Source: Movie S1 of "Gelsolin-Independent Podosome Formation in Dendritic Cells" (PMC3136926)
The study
The authors use dendritic cells grown from the bone marrow of wild-type and gelsolin knock-out mice to test what gelsolin, an actin-severing and capping protein, does in podosomes. Podosomes are dynamic, F-actin-rich adhesion structures on the ventral cell surface, linked to degradation of extracellular matrix. They have a dense actin core and, where present, would be seen with an actin marker.

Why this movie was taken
It is the gelsolin-deficient half of a live-imaging comparison; a separate movie shows wild-type cells. Cells were transduced with a retrovirus coding for GFP-actin (shown in grey; brighter means more actin) and seeded in glass-bottom dishes. No LPS or other stimulus is mentioned for this movie. The montage shows four separate time-lapse sequences in a 2 by 2 layout, all gelsolin-deficient. Images were taken every 10 s for 15 min; the printed number is time in seconds (0 to 900). No scale bar is given.

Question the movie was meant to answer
How do actin-rich structures behave over time in dendritic cells that lack gelsolin?

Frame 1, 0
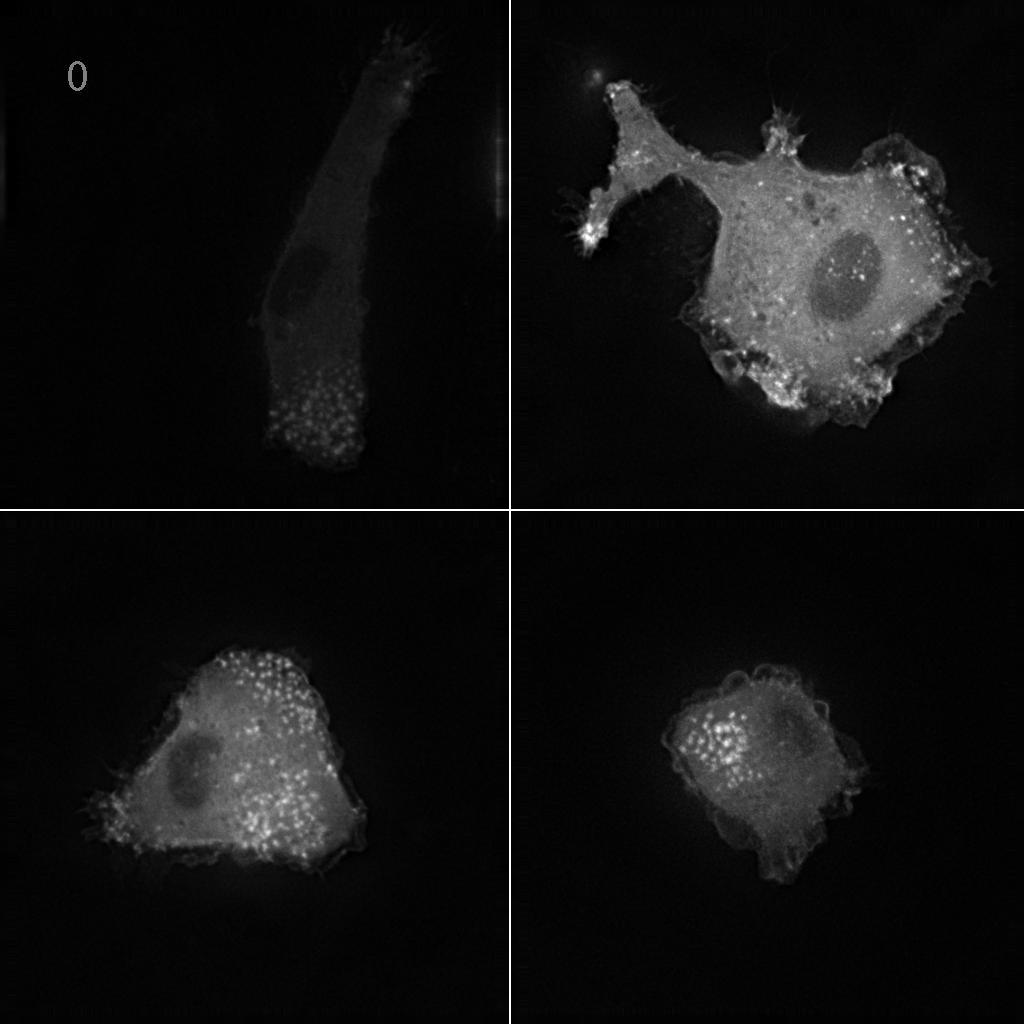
These gelsolin-deficient dendritic cells already hold actin in discrete dots that look like podosome cores, so gelsolin does not appear to be strictly required to build them. In other work, a podosome core is a dense, branched actin column nucleated by WASP and Arp2/3, ringed by integrins, talin and vinculin. Cores turn over within minutes, letting the cell grip and degrade matrix locally while it moves. Gelsolin severs filaments and caps their barbed ends, so its loss could impair core assembly or slow core turnover; cofilin and CapG might compensate. A single frame cannot separate these, so the movie will test how long cores last and whether new ones form.

GFP-actin marks both filaments and the diffuse monomer pool, which is dimmer over each nucleus. The elongated cell packs its dots into its broad end, probably the front, while its narrow opposite end carries spiky protrusions or retraction fibres. The triangular cell has two large groups near its margins, and the small rounded cell has one compact cluster. The large spread cell differs: its dots are sparse, some overlying or underlying the nucleus, and much of its bright actin lies in ruffled edges and the tips of its branched extension. Matrix degradation is not reported here.

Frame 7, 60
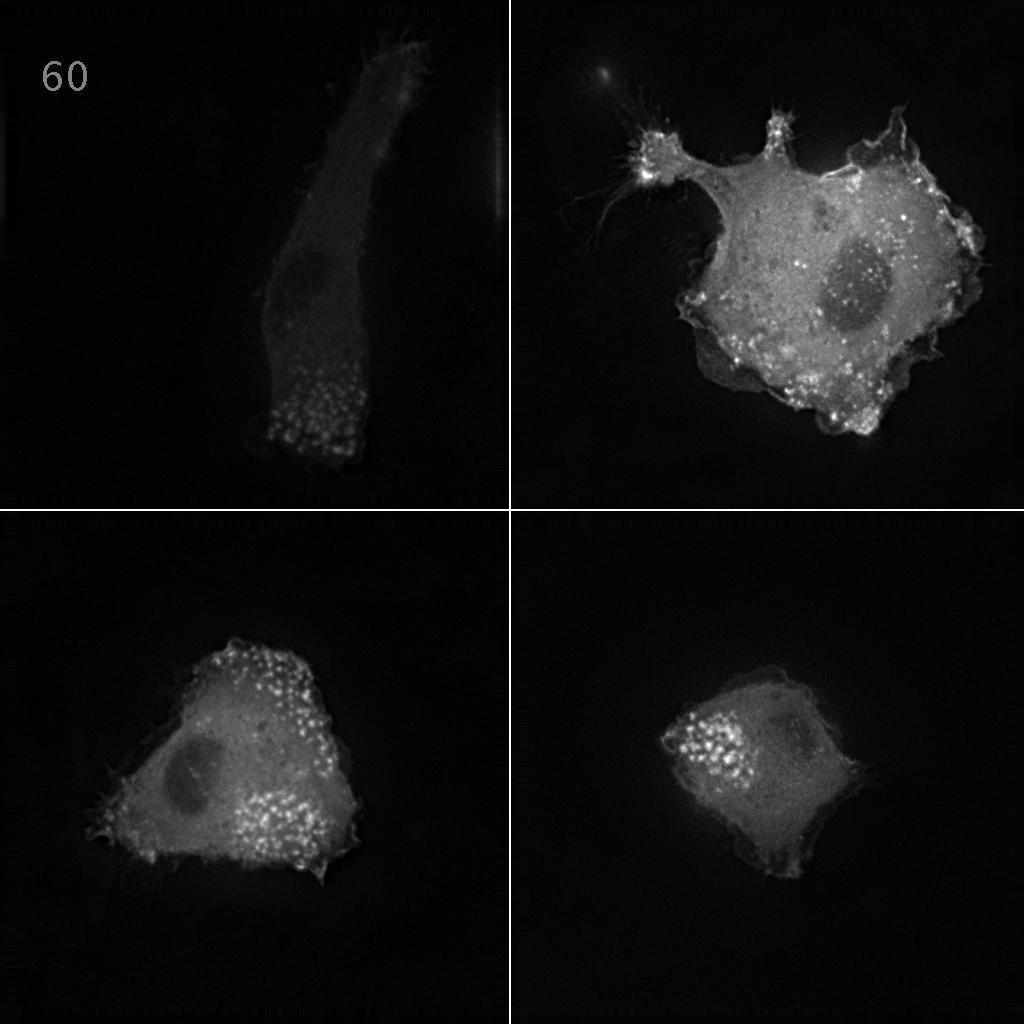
Without gelsolin, these cells still remodel actin within a minute, but at different speeds in different structures. The podosome groups persist while their membership shifts. In the triangular cell, most scattered cores between the two groups disappear, leaving a sharper ventral cluster and a band along the margin, so some cores can be dismantled without gelsolin, perhaps by cofilin-driven severing. The small cell's cluster becomes brighter and tighter as its peripheral ruffles flatten, which suggests actin is being added to cores, though a focus shift could contribute. The elongated cell's cluster barely changes.

The large cell is far more restless. It withdraws both arms of its branched extension into one actin-rich, spiky knob, trailing thin retraction fibres, probably through myosin contraction and adhesion release. Its ruffles fold and dissolve within tens of seconds, and a thin lamella spreads from one margin. Its dots reshuffle too quickly to tell podosomes from other actin patches.

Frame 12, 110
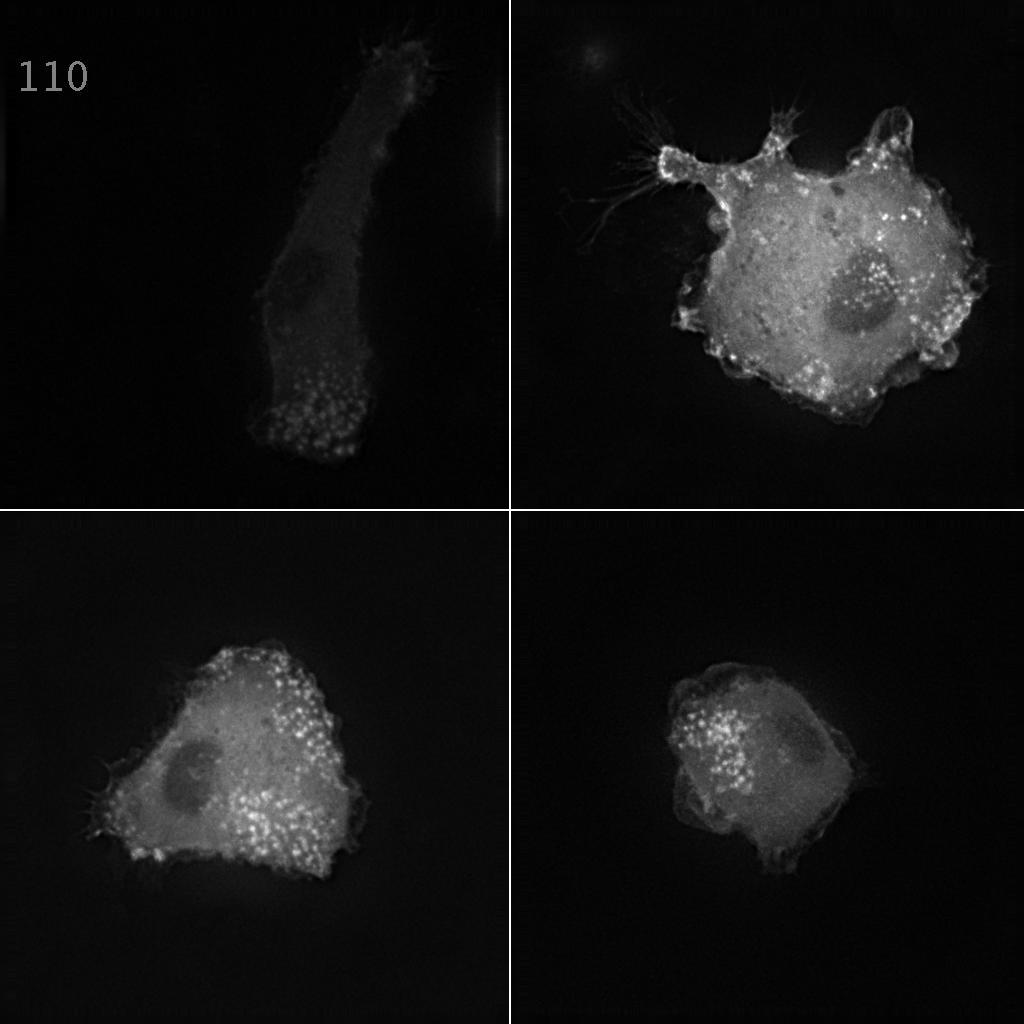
Gelsolin-deficient cells keep rearranging their podosome groups while their edges move, so cluster position is not frozen without gelsolin. In the small cell, the compact cluster loosens into a curved band reaching toward the nucleus, and its individual cores look smaller and less bright, so the earlier tightening was not a lasting trend. At the same time thin, core-free lamellae fan out around the clustered side, probably pushed by Arp2/3-driven branching. In the triangular cell, cores extend the ventral group toward the nearby corner and lengthen the marginal band down toward it. New assembly, splitting of existing cores or short-range movement could all contribute. The elongated cell's cluster largely persists beside a small lamella.

The large cell pulls its knob closer to the body, leaving longer retraction fibres, and remodels one ruffle into a blunt protrusion. Dots light up over the nuclear region within about 10 s, which is fast for podosome assembly, so dorsal actin patches or a focus shift remain possible.

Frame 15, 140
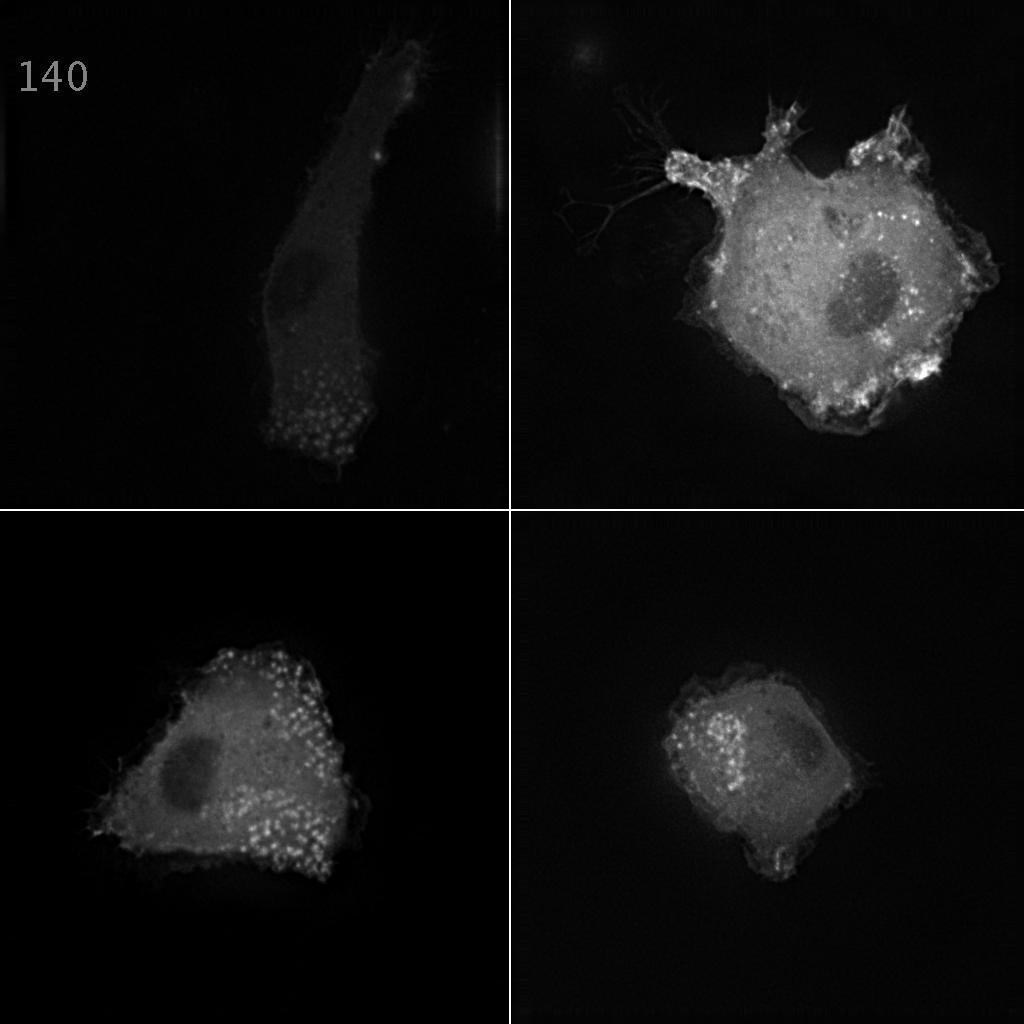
Podosome groups outlast the membrane activity around them: over 30 s, gelsolin-deficient cells rebuild their edges while most clusters hold their place. The triangular cell keeps both groups, and the cores look more separate; their dimming is hard to interpret because that panel's background also darkens. Actin patches along its narrow corner and nearby edge fade. The small cell's cluster loses cores and opens into an arc with a distinct band facing the nucleus; its core actin falls by more than a quarter, so disassembly outpaces assembly there. Its side lamella withdraws and an actin-streaked protrusion grows below. The elongated cell retains its cluster as the thin lamella beside it retracts, so that broad end is not steadily advancing.

In the large cell, a marginal ruffle folds into a dense actin mass while flat lamellae replace rounded ruffles elsewhere, probably through Arp2/3-driven assembly and contraction. Dots over its nucleus thin out, yet a short row beside it persists throughout, so at least two populations with different lifetimes may coexist. The row could be podosomes, but its identity remains uncertain.

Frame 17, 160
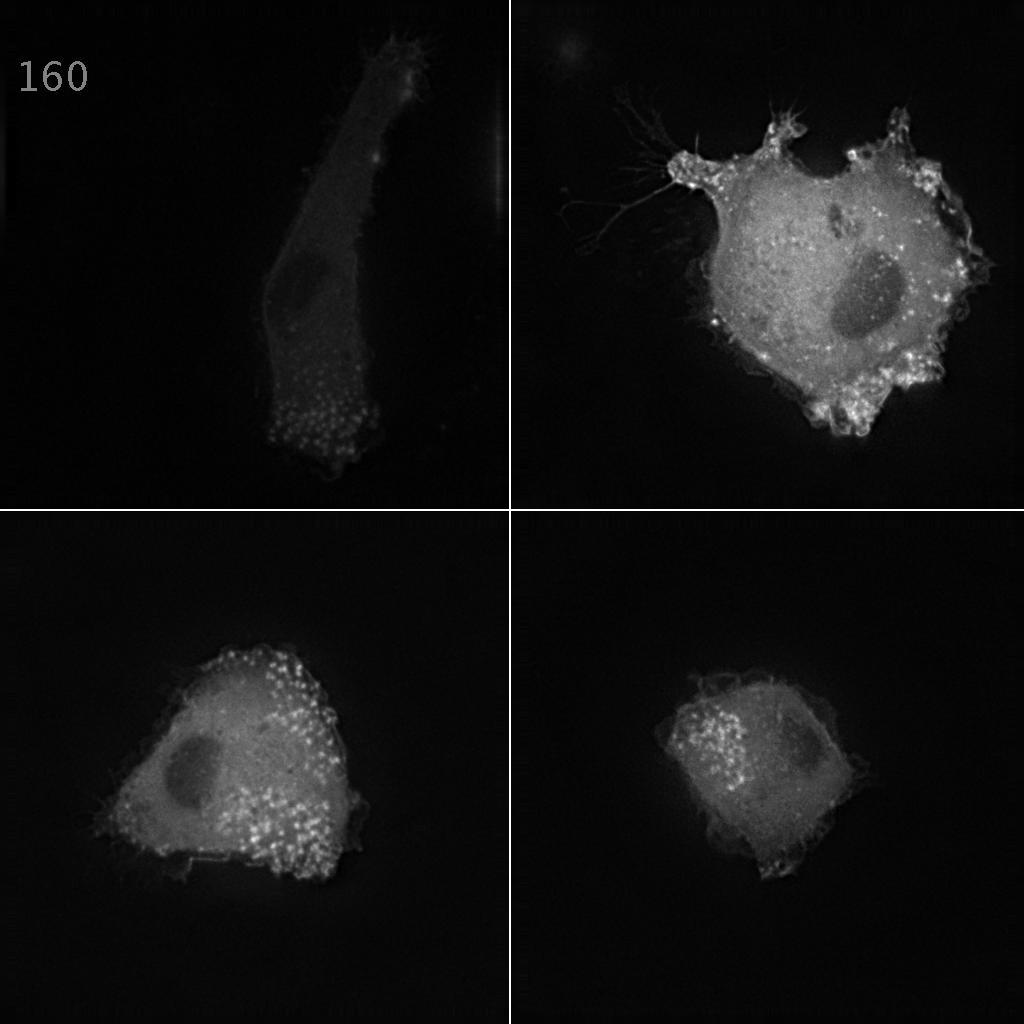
The gelsolin-deficient cells keep their podosome groups in place while actin at their edges is rebuilt within 10 to 20 s. In the triangular cell both groups persist, still separated by a nearly core-free zone, as a thin lamella below the nucleus folds and then spreads again with a sharp actin rim. The panel's background has recovered, so the earlier dimming there was probably not actin loss. The small cell's arc closes into a more compact cluster without gaining core actin, so short shifts or balanced loss and assembly are likelier than net growth. Its lower protrusion shrinks to an actin-dotted tip and a lamella opens beside it. The elongated cell's cluster holds behind a small new edge bulge.

The large cell withdraws its flank lamella and breaks its dense actin mass into a wider ruffled zone. Its row of dots near the nucleus, which I called persistent, now scatters, weakening the case for a stable podosome population there; dorsal patches or a focus change remain possible.

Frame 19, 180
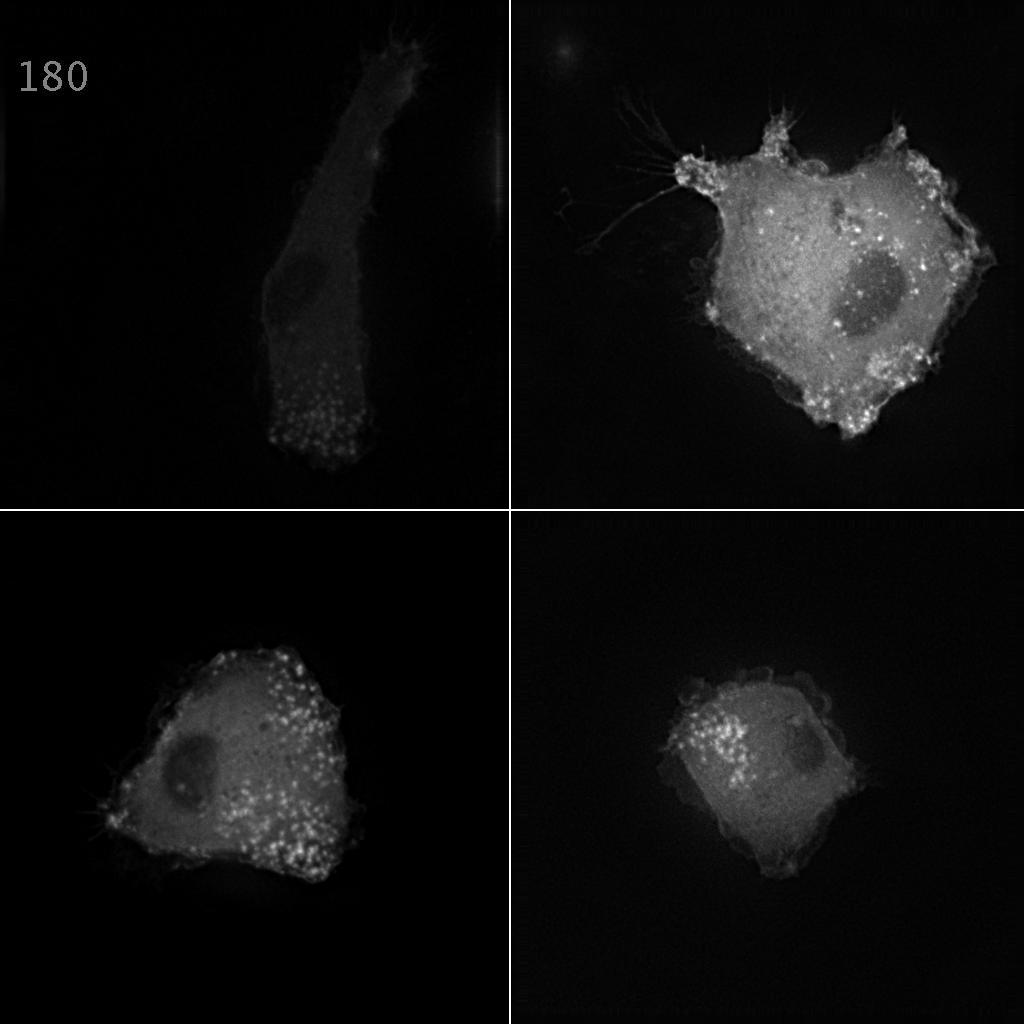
The podosome groups keep exchanging or repositioning cores without gelsolin while actin concentrates at new sites within 20 s. In the triangular cell, the marginal band and ventral group persist, but the ventral cores spread apart, with the brightest nearest the adjacent corner. The lamella below the nucleus withdraws, while actin builds into bright dots at the spiky opposite corner. That local gain occurs as the panel's background darkens again, so it is probably real accumulation; its speed does not distinguish new adhesions from ruffling or contraction.

The small cell's cluster tightens around brighter cores. Its lower protrusion retracts to a blunt edge as a thin lamella spreads alongside the cluster, so pushing and withdrawal occur at neighbouring edges. The elongated cell keeps its cluster as the edge bulge disappears.

The large cell's ruffled zone resolves into dots just inside the margin, possibly podosomes exposed as overlying ruffles flatten. More dots appear around the nucleus, but this could be reassembly or a focus shift.

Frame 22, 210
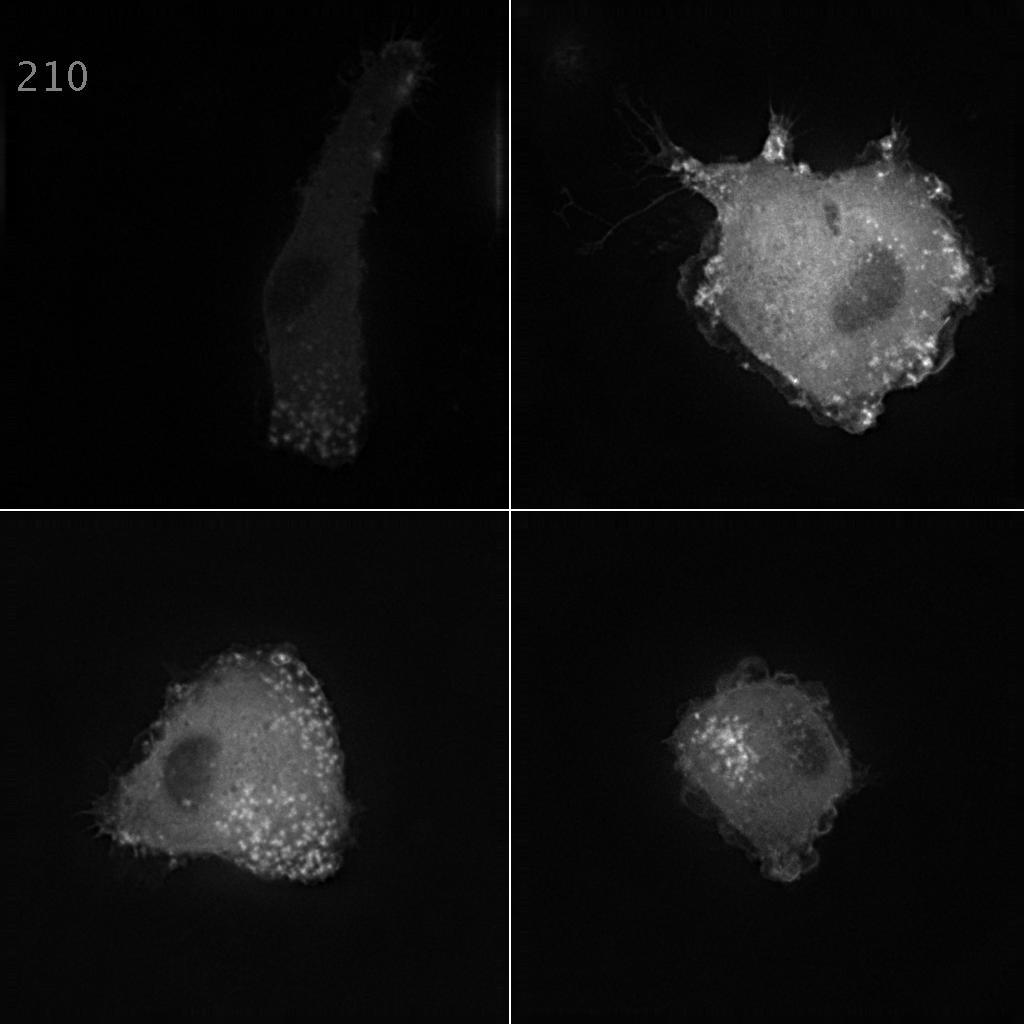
Podosome groups again outlast the actin around them, even without gelsolin. In the triangular cell, the ventral group and marginal band stay in place with cores still discrete, although individual dots shift or exchange. At its spiky corner, the bright actin I noted last time breaks up within about 20 s into fine spikes and small dots, which favours a transient ruffle or contraction over new podosomes. A small actin-rimmed loop appears at the upper end of the band, probably a membrane fold.

The small cell holds its cluster, brightest in the middle but with somewhat fewer cores, while curled ruffles replace smoother edges and its lower tip regains actin. The elongated cell's cluster persists as actin brightens modestly near its narrow end.

The large cell disperses its dense knob into a thinner, spiky stub and spreads a lamella with actin clumps along the neighbouring flank. Most dots over its nucleus are gone, so they are probably short-lived patches, unless focus shifted.

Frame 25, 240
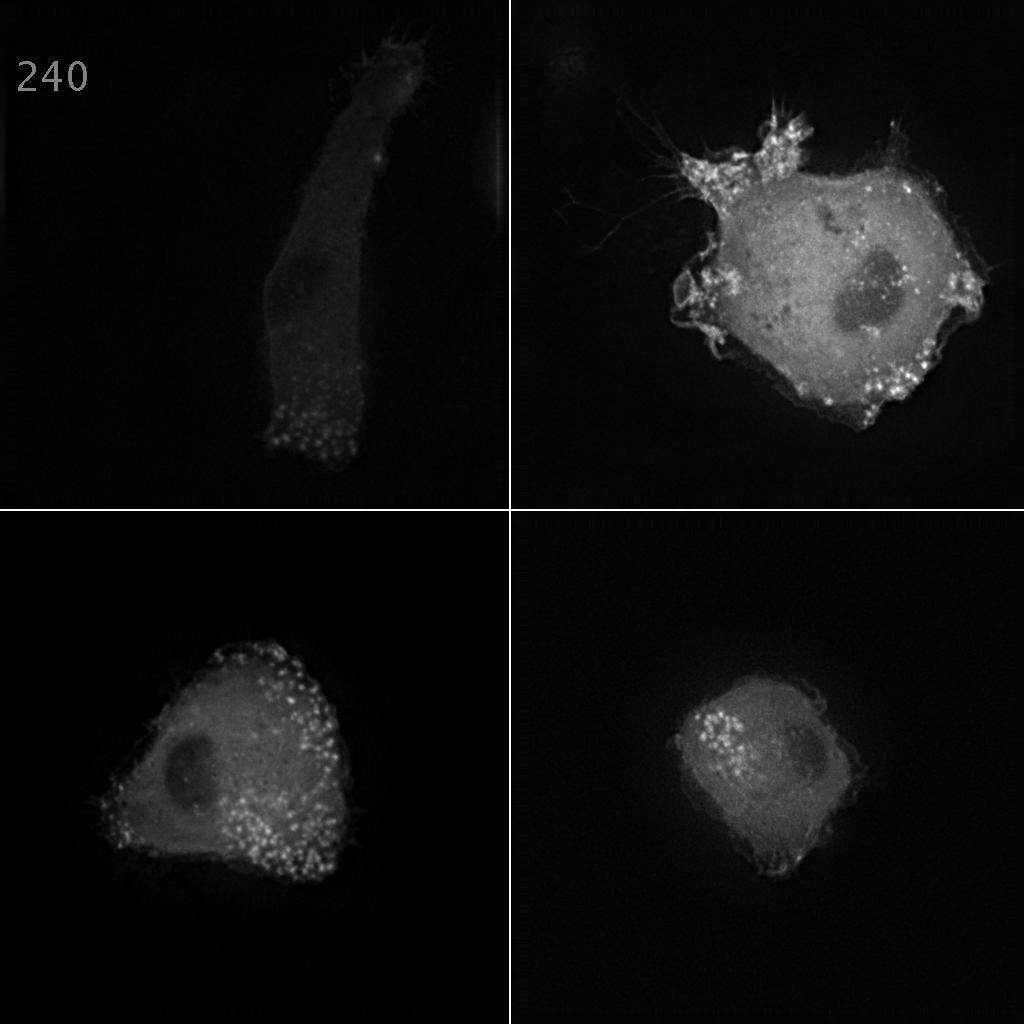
The gelsolin-deficient cells keep gathering and dispersing actin at their edges within 30 s, while their podosome groups stay put. The large cell builds actin progressively into its spiky corner and the neighbouring stub, which merge into one broad, dense patch. A third spike nearby loses its bright actin, leaving fine fibres. Arp2/3-driven assembly combined with contraction could explain this local thickening, so the knob's earlier dispersal was only a phase. The flank lamella folds into actin-rimmed loops, probably as it detaches and curls back. Dots reappear beside the nucleus and then over it, consistent with short-lived patches. A row inside the opposite margin persists and sharpens into discrete dots, making it the better podosome candidate in this cell.

The small cell flattens its curled ruffles as its cluster shrinks to fewer, more separate cores, so loss again slightly exceeds assembly there. The triangular cell keeps both groups, and the elongated cell keeps its cluster while its narrow end spreads into a small, spiky fan.

